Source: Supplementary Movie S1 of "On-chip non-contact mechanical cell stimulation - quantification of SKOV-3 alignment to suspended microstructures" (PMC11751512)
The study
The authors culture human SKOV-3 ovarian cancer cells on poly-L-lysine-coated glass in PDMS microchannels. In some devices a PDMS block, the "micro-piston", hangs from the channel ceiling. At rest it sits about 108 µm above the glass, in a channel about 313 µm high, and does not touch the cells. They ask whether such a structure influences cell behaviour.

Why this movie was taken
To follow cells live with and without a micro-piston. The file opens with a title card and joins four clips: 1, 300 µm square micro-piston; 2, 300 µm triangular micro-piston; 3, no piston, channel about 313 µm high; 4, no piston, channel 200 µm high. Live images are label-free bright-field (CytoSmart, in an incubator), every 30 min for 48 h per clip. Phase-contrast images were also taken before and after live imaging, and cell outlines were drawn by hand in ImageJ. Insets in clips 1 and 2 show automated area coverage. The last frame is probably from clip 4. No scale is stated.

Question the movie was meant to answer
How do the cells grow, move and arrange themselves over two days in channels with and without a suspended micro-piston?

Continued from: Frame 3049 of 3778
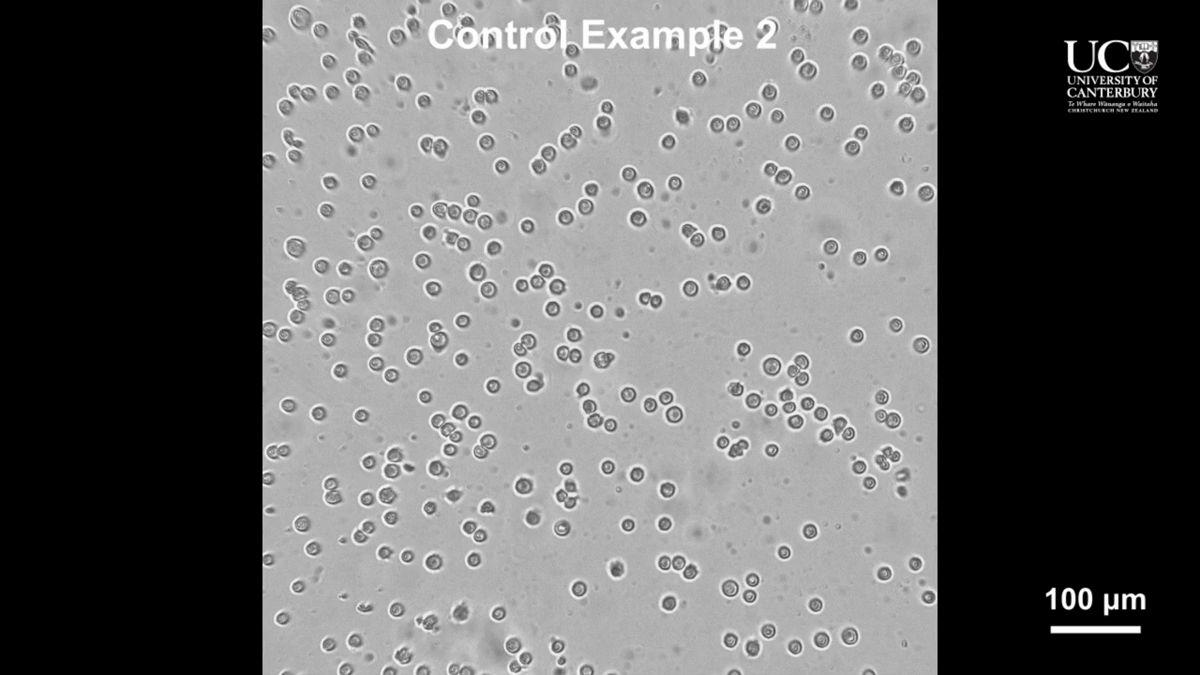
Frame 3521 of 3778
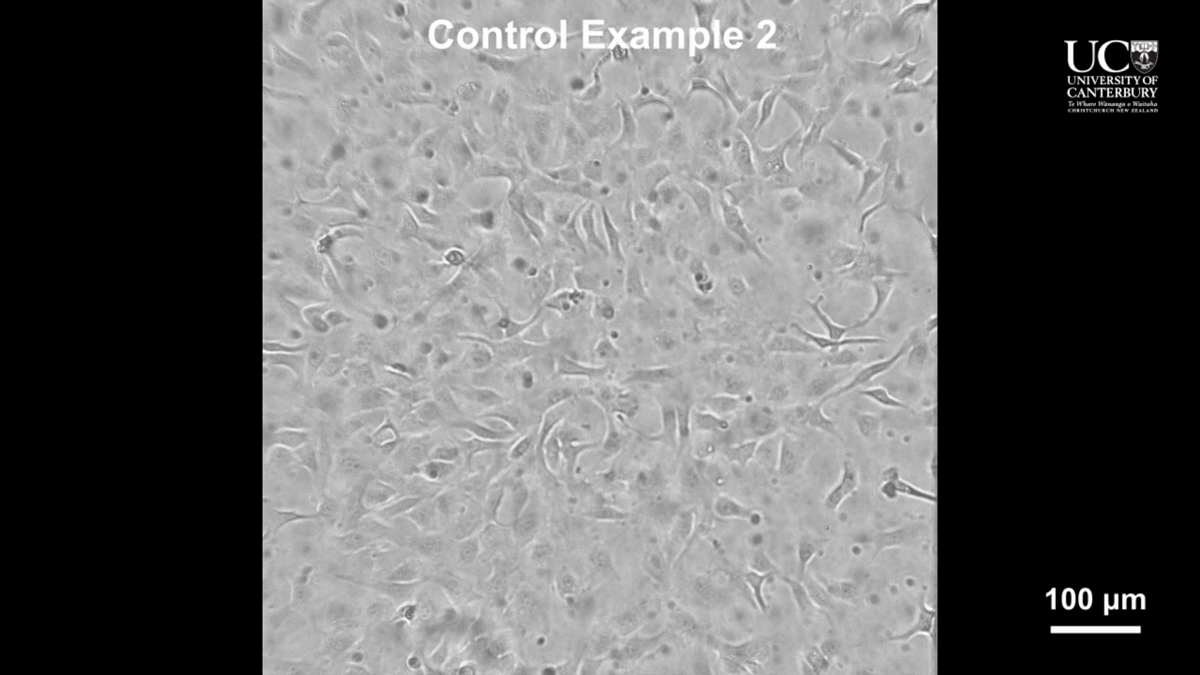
Without a piston and in the shallower channel, the SKOV-3 cells take the same course as before. The spheres spread fast into spindles and stars, which already occupy most of the initial open patches early in the interval. Thinning and rearrangement then follow more slowly, with nuclei visible in faint cytoplasm. A 200 µm ceiling therefore does not prevent attachment, spreading or filling.

Some cells are lost along the way. One sphere stayed almost in place, broke into a cluster of blebs and left small remnants, strongly suggesting apoptosis; another had blebbed earlier. This supports death as one possible fate for the previous control's persistent spheres, though not for each of them.

Long spindles dominate midway, then a faint layer gives way to many clearer, crescent-edged cells. Crowding probably contributes, but a focus or medium change could exaggerate that last shift. A short row of parallel spindles and a curved group around a pocket now show local order arising from round cells without a piston, probably through neighbour contact.

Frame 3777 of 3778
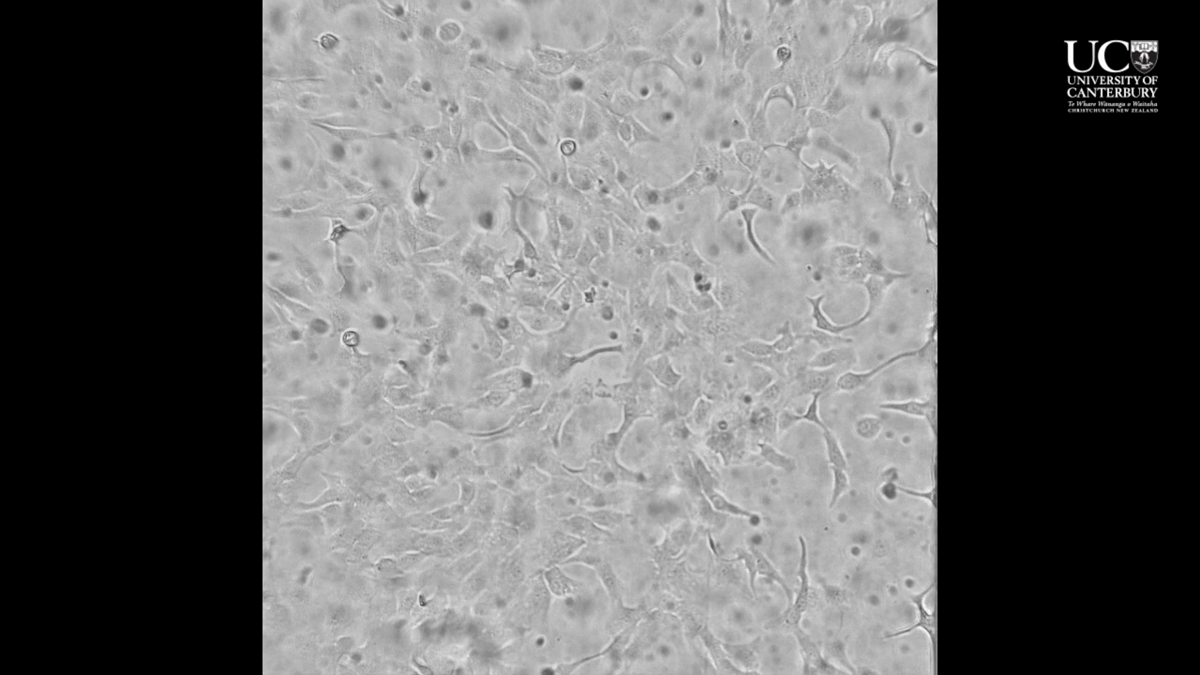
The SKOV-3 cells keep dividing and rearranging in the shallow, piston-free channel, but the layer still does not close on its sparser right side. Early on, several cells round up almost together, and some become paired bodies that flatten within about half an hour: clear divisions. Rounded cells then keep appearing at changing sites, and most are soon gone, which favours mitosis over lasting distress. On the right, one spread cell contracts, two compact bodies take its place, and then a branched, spread cell lies there. This suggests division and respreading, though I cannot follow both daughters. The same branched cell then joins an isolated spindle below, and the two remain linked as a chain, so contact can build elongated order.

That order varies in how long it lasts. The parallel row seen earlier disperses, while the crescent cell around the rounded pocket holds its curve throughout, probably under tension between anchored ends. A dark, lobed, stalked cell barely moves and may be dead.

Growth, local alignment and lasting gaps therefore all occur without a piston. Shared orientation at piston borders remains unproven as a mechanical response, because these controls offer no matched edge to compare.

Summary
SKOV-3 cells settle on poly-L-lysine glass as near-spheres, spread (probably through integrin adhesions and actin protrusion), then crawl, reshape and pack against neighbours. In the square-piston culture, coverage rose from about 38% to 78% within 3 h, too fast for division, so cells were flattening. It peaked near 81% at 6.5 h, drifted to about 72% by 24 h, dipped to 67% at the medium exchange, recovered within about 1.5 h, then climbed to about 85% by 35 h and levelled off. Cells divide in all four cultures, including beneath both pistons: they round up, sometimes show a metaphase-like band, become two bodies and respread within about one to two hours (for example frames 519–540, 547–561, 1751–1772, 2640–2668, 3536–3550). Division therefore probably contributed to the later climb. The glass under the square piston started sparse, at roughly half the surrounding density, and filled inward from its lower border; central pockets remained. About a dozen cells already lay beneath the triangle, mostly in its upper half. That culture was partly spread at first view, while both piston-free cultures began as near-spheres; all followed a similar course. A few cells blebbed or shrank, probably dying.

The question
The movie answers this partly. It clearly shows spreading, local migration, division and packing in all four cultures, with or without a piston (frames 233–801, 1265–2145, 2150–2889, 3049–3777). Proliferation is seen in individual cells, but its rate is not measured. Cells lying across piston borders became more evident by 49 h (frames 937 and 2145), yet others ran along or oblique to them, including a spindle beneath the triangle (frame 1401). Below the square's lower border, outlines ran within about 5–40° of perpendicular for most of the live clip, but a patch more than 200 µm from the piston became more strongly ordered, and similar short-range order arose in the piston-free channels. Sparse seeding under the block, infill, crowding and selective outlining could explain the border pattern. Without cells outlined along matched virtual edges in the controls, the movie does not establish alignment to a suspended structure, nor mechanical stimulation as its cause.

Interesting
First, coverage fell from 6.5 to 24 h and reversed at the medium exchange (frame 961). Visible cell texture in both piston-free cultures also fades and recovers around 24–28 h, near brief shifts of the field that suggest handling, whereas the triangular-piston culture shows neither shift nor rebound. The piston is therefore not needed. Depleted medium may limit spreading, although refocusing or missed thin cells could explain it. I am fairly sure the reversal recurs, unsure of its cause. Membrane labelling, with fresh versus conditioned medium exchanged at different times, would test it.

Second, rounded, smooth-edged openings persist beside crescent cells, with and without a piston (frames 801 and 3777). Anchored cells may hold curved edges by myosin tension, or the glass there may be poorly adhesive. I am confident of the persistence, not the mechanism. Blebbistatin, laser cutting and adhesion staining would separate these.

Third, without the piston at least two cells stayed round for some 13–15 h (frames 2668–2889), beside cells that divided in one to two hours. Arrest, poor attachment or death is possible; one sphere in the shallow channel blebbed apart, suggesting apoptosis. I am fairly sure these are not normal divisions. A histone reporter with a caspase dye would distinguish the fates.

